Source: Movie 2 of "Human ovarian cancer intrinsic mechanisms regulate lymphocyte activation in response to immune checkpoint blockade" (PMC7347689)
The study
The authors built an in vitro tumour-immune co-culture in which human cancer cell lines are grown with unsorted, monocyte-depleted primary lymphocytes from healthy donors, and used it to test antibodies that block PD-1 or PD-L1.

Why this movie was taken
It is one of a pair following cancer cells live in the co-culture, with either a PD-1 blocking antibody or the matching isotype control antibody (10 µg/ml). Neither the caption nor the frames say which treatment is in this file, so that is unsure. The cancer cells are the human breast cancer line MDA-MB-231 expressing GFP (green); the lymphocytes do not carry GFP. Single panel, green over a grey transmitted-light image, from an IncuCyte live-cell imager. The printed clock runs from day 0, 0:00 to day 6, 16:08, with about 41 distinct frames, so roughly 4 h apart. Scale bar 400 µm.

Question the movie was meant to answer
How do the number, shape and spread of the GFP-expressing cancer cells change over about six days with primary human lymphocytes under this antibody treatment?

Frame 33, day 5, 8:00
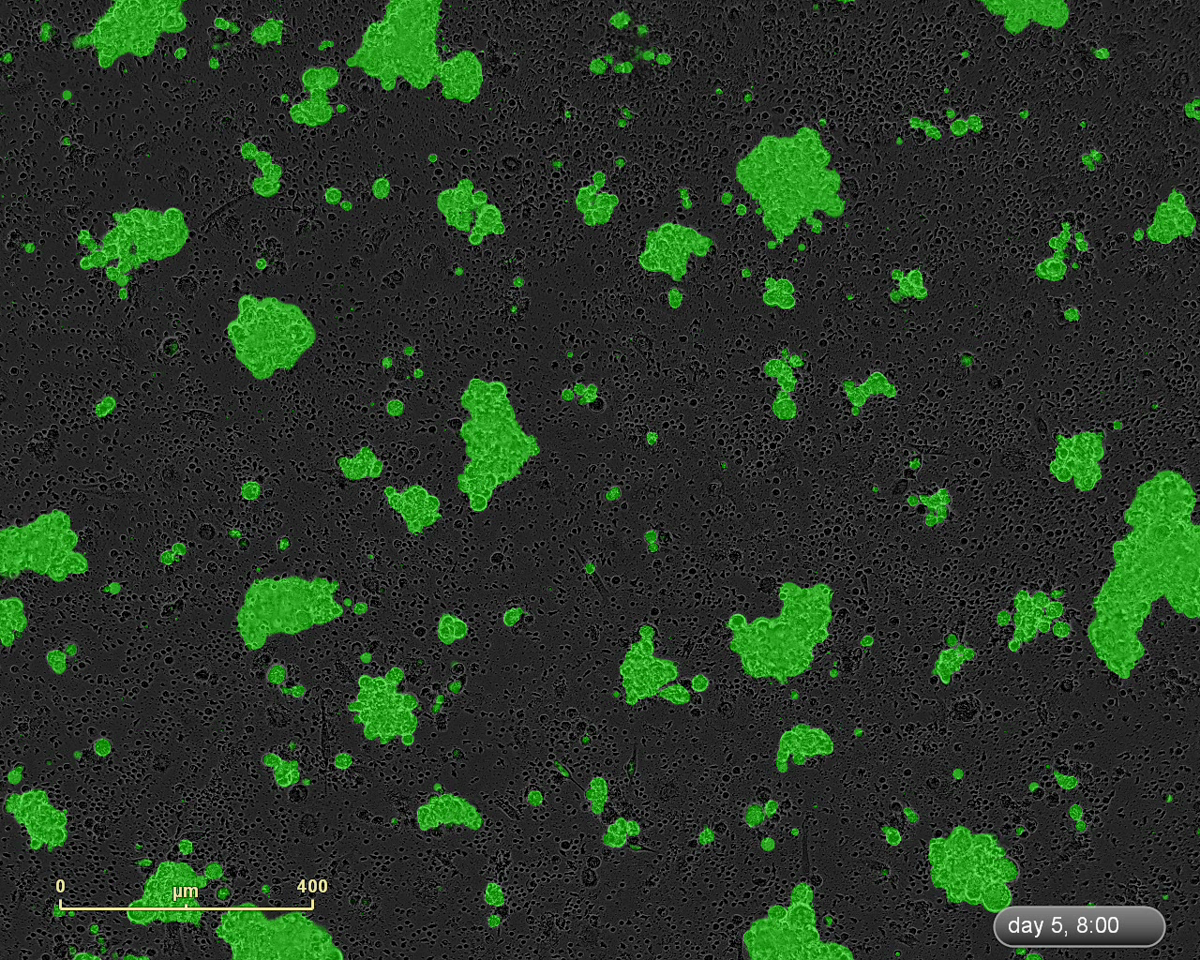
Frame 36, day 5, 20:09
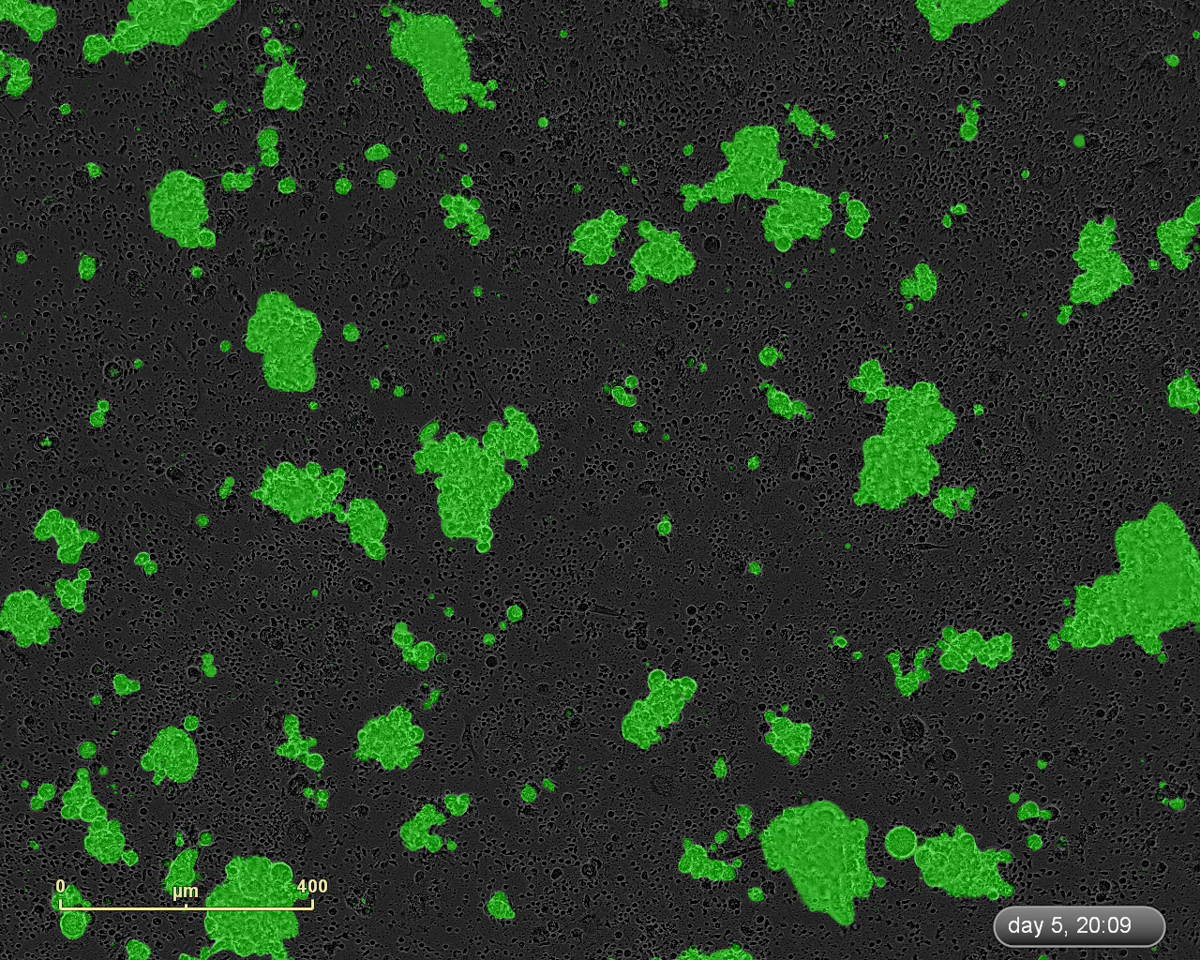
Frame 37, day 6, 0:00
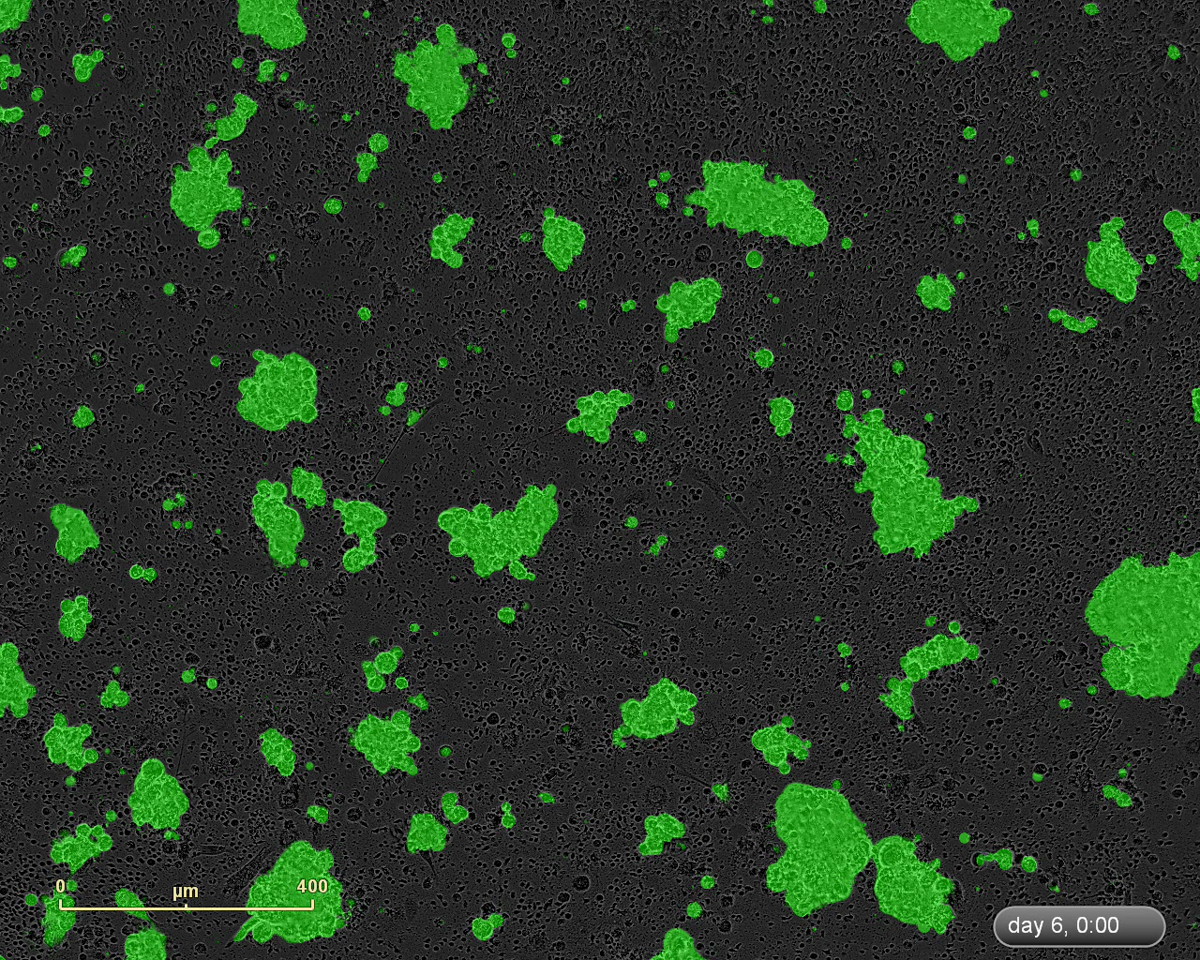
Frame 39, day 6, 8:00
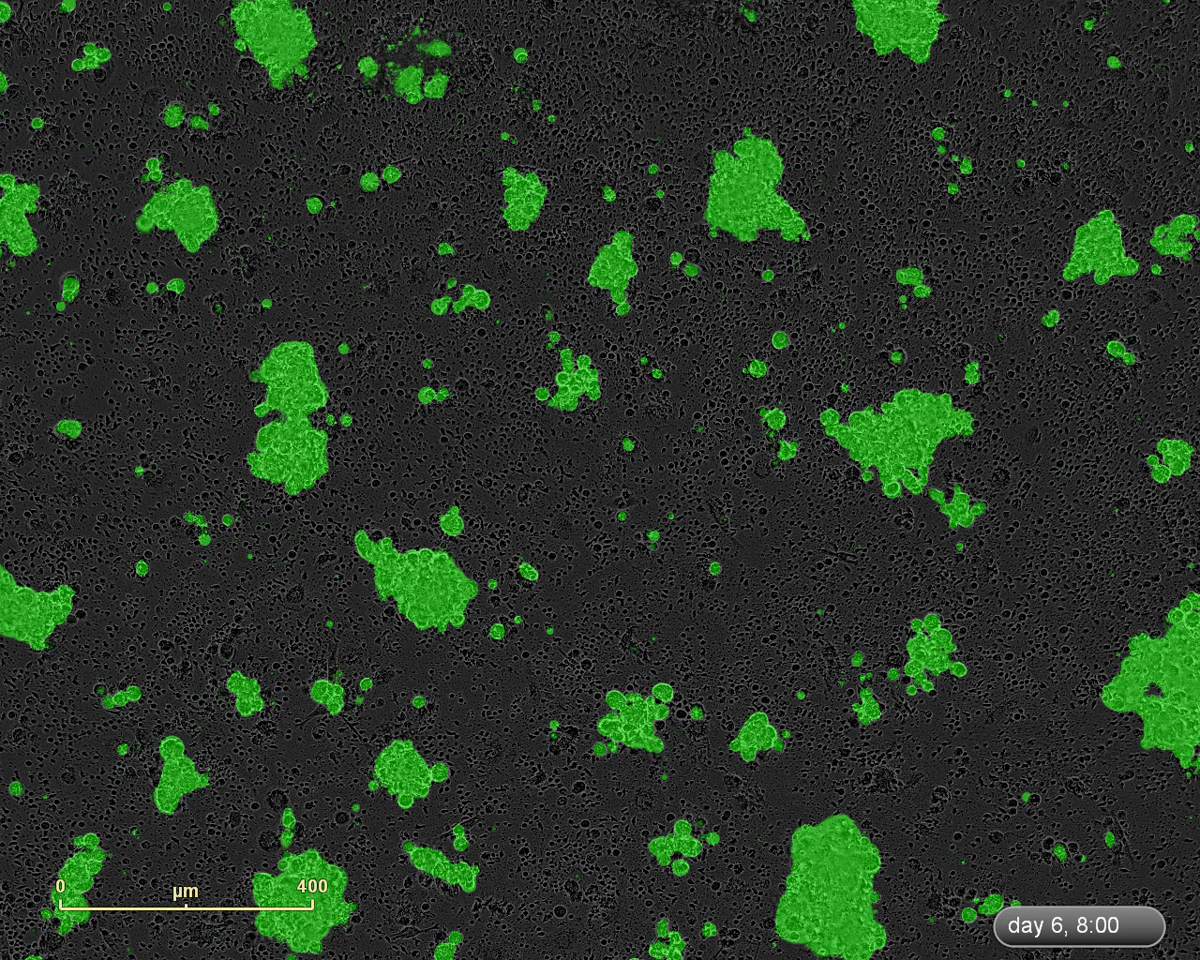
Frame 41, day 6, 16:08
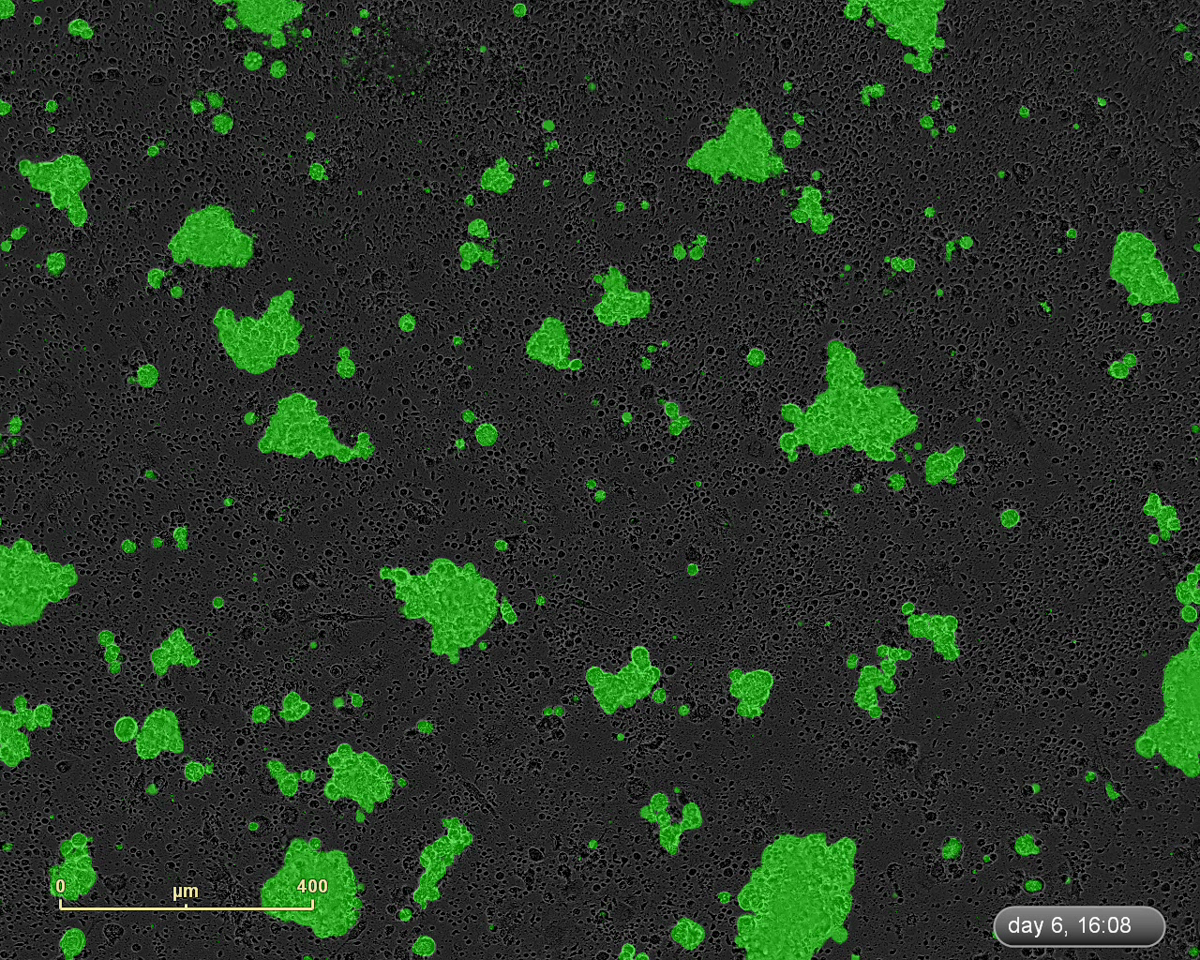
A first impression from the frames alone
A large aggregate's site is reduced to blurred pieces, then specks over a dark granular patch. Seen: a big GFP-positive aggregate carries fragments and dark granular cells along one flank at day 6, 0:00. Blurred GFP-positive pieces among specks lie near that site at 8:00, and only specks over a granular patch remain at 16:08, while other large aggregates stay intact. Inference: this may be focal, whole-group tumour death, possibly immune, that starts at one flank. It could also be an aggregate that slid aside and left debris, because a similar tapered mass lies about 200 µm away at 8:00.

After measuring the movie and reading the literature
One tumour clump falls apart within hours
In a dish of human breast cancer cells and lymphocytes, 1 of 19 cancer clumps blurred, broke into pieces and became a bed of specks over about 8 to 16 hours, but what caused it was not tested.

What could not be tested comes first: there is no death dye, no label on lymphocytes, no lymphocyte-free movie and only 4 h sampling. The cause is therefore inferred, and the event is one clump.

The cancer cells gather into loose clumps that drift and merge for six days. The question was whether one clump near the upper left died as a group or slid away.

The observation holds. Through frames 34-37 the clump is a compact mass of roughly 4,700-5,400 px, about 130 µm across. At frame 37 small green fragments and dark granular cells lie along its right side. At frame 38, which the first reader's text skips, the mass is smeared: of 934 aggregate-frames in both movies it has the lowest GFP excess and inner texture and the most partial-intensity rim. At frame 39 blurred pieces remain; by frame 41 only specks lie over a granular bed. Green area at the site falls from 5,201 to 212 px. The speck field is the densest in the movie (24-33 per disc against 15 or fewer in the other 38 frames and 12 or fewer in the other movie).

Of 19 clumps at frame 37, one ends this way; 15 link to frame 41 and two probably merged. Not all are unchanged: two interior clumps lost 40-44% of their area.

The sliding rival is weakened, not excluded. A neighbour already sat to the left at frame 37, and a green tip stays at the top edge at its position in frame 38. But an automatic linker joined the frame-38 mass to that neighbour, clumps can move over 100 px in one interval, and frame 38 is clipped.

I infer that the clump died and that lymphocytes probably did it. The paper reports with caspase-3/7 dye, in sister experiments, that death of these cells rises after day 3, more so under PD-1 or PD-L1 block. A non-immune break-up remains possible. A start at one flank rests on a single frame and is weak.

The paper plots bulk GFP and caspase counts, not single clumps. Fragmentation of single spheroids by T cells is known (PMC9166723), as is destruction of colon spheroids by allogeneic human T and NK cells (PMC6417026). What is left as new is only the setting. With 1 event here and 0 in the other movie, and no treatment labels, it says nothing about the antibody. Faster imaging with a death dye and labelled CD8 and NK cells would settle the cause.

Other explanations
1. B slid about 135 px left and left debris, so the mass at (275,35) in frame 39 is B. For: similar tapered shape; clumps here can move over 100 px in 4 h; the linker's ambiguity. Against: mass A already sat at (272,22) in frame 37; in frame 38, after upward drift, green remains at the top edge at x=262-275, where A should be, though this could be a small group; the frame-39 mass has ordinary texture (14.7) and edge (27.5) whereas frame 38's is extreme (10.9, 21.0), so it would have to recover while A vanished. Even then part of B was shed as GFP pieces (2089 px at frame 39). About 8%.
2. Part or all of B left through the top edge, leaving debris. Frame 38 is clipped; later the field moved back and the debris bed is fully in view. About 5%.
3. Local focus or lifting: may add to the blur at frame 38, but pieces and specks last three frames. As the main cause, about 2%.
4. Real break-up without lymphocytes (hypoxia, nutrient loss, detachment). The paper's tumour-only caspase control argues against nutrient lack in bulk; untested for this clump. About 30% of the break-up probability.

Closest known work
Nearest: PMC9166723 (opened, passages): many single B16 spheroids with antigen-specific T cells; 'rapid shedding of cellular material and debris' called spheroid fragmentation, timed with caspase-3/7. Same: fate of single clumps, brightfield fragmentation. Differs: mouse cells, Matrigel droplets, known antigen, hours after T cells are added.
PMC6417026 (opened, passages): allogeneic human T and NK cells infiltrate HT29 spheroids, with caspase activation and destruction by 48 h, with live movies. Differs: preformed colon spheroids, IL-15, volume readout.
PMC9849137 (opened, passages): death of individual patient organoids linked to engineered T cell contact; uneven sensitivity.
PMC5951939 (opened, passages): Vδ2 T cells destroy colon spheroids.
PMC9647090 (opened): search words found nothing useful. PMC8410835 (abstract only): additive cytotoxicity, a possible mechanism.
Left as new: only the setting, a self-assembled MDA-MB-231 clump in unsorted, monocyte-depleted co-culture, breaking up late (day 6); n = 1.

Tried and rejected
Texture map of grey pixels did not pick the site: negative; the same call's darkness minimum did, in frames 40-41. The vanishing-clump search finds mostly motion and edge exits; not used as a killing rate, though it recovers B. Its first version gave no output. Field correlation is weak (peak 0.28-0.68), used for direction only. The automatic linker misjoins the A/B pair; its other links were not checked one by one. A second dark patch at the top edge near x=676 and small cluster loss at frames 32-34 there are not counted. Treatment: green area starts at 0.055 and 0.054 and ends at 0.10 (main) and 0.175 (other), so the main movie is more likely PD-1 block; inference only.

